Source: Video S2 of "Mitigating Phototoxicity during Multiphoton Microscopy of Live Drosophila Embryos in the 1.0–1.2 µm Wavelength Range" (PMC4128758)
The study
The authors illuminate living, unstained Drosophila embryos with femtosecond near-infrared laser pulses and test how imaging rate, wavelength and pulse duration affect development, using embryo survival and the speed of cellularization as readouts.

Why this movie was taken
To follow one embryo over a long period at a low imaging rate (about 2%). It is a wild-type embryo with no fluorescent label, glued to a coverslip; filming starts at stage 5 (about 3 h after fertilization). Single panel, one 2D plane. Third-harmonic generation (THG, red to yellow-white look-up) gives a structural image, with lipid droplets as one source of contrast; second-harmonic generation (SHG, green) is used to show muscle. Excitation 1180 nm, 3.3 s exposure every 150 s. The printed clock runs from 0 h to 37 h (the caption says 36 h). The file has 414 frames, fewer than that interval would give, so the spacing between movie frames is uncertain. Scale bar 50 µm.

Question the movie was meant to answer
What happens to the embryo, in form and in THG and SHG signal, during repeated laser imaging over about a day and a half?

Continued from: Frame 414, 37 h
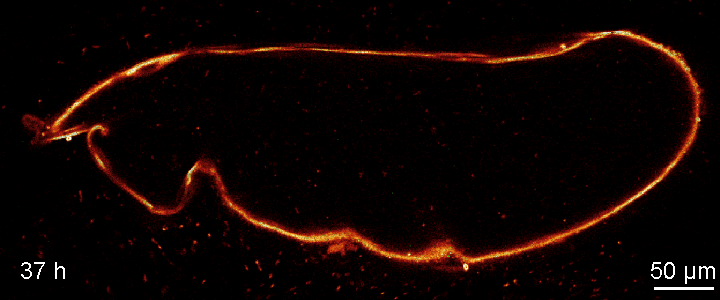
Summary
The embryo builds a larva from maternal stores, using folding, cell movement and later muscle. At 0 h its cellularizing blastoderm surrounds the yolk above a lipid-rich, strongly THG-positive layer. Within the first clock hour it begins gastrulation, head folding and germband extension. The mouth opens by 5 h. The germband starts sliding back soon after 5 h and retracts mostly at 7-10 h, exposing presumed amnioserosa; the midgut encloses the yolk around 12 h. Dorsal closure is probably complete by 15-16 h, as the midgut constricts and neuropil appears in the nerve cord.

From about 17 h the body jumps in and out of the plane, probably its first muscle-driven movements. Foregut lining and a shortening nerve cord appear by 19 h. By 24 h the animal has scalloped cuticle, and SHG forms a body-wall band, reporting ordered myosin in muscle. The tracheae probably fill with gas just after 24 h. At 28-36 h the larva repeatedly contracts its body wall and rolls. It hatches just after 36 h, leaving an empty, recoiled vitelline envelope at 37 h.

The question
The movie answers the descriptive question clearly for this embryo: form progresses from blastoderm (0 h) through mouth formation (5 h) and yolk enclosure (12 h) to a muscular larva (33 h) and an empty envelope (37 h). THG changes from a continuous lipid-rich band to organ, cuticle and probable tracheal interfaces. SHG is at background until about 18 h, sparse at 19-22 h, strong by 24-33 h and gone after hatching.

It answers the safety question only partly. Imaging did not prevent hatching, but hatching was late for 25 °C. Cooler temperature slows all stages in proportion up to tracheal filling, and hatching time after dechorionation varies widely (PMC3998915). Without temperature data, an unilluminated control or a view of the larva afterwards, subtle damage cannot be excluded. One plane leaves some tissue identities uncertain.

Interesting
First, rounded THG-bright bodies changed position beneath the ventral head epidermis around 12 h, then left the plane. They could be hemocytes carrying engulfed, lipid-rich debris. I am moderately sure of movement, less of identity. Hemocyte and apoptosis reporters, or embryos lacking hemocytes, imaged in three dimensions would test this.

Second, probable tracheal gas filling preceded hatching by roughly 12 h, and the first body jumps by about 19 h. In other work, uncoordinated bursts of movement begin only about 4 h before hatching (PMC3631234). Retraction and movement onset were late by only about a third to a half, so the extra delay may be concentrated at the end, perhaps through impaired motor control, difficulty tearing the envelope, or mild hypoxia, in which larvae struggle to escape (PMC4670008). The interval is clear; its cause is not. Temperature-matched embryos, unilluminated or exposed only before or after filling, would separate these.

Third, denticle belts, tracheae and pharyngeal SHG changed sides around 34 h, strongly suggesting that the larva rolled; smaller turns probably began near 17 h. Asymmetric muscle activity could drive this and perhaps position the mouth hooks for hatching, which is speculative. Faster volumetric imaging with temporary motor-neuron silencing would test it.

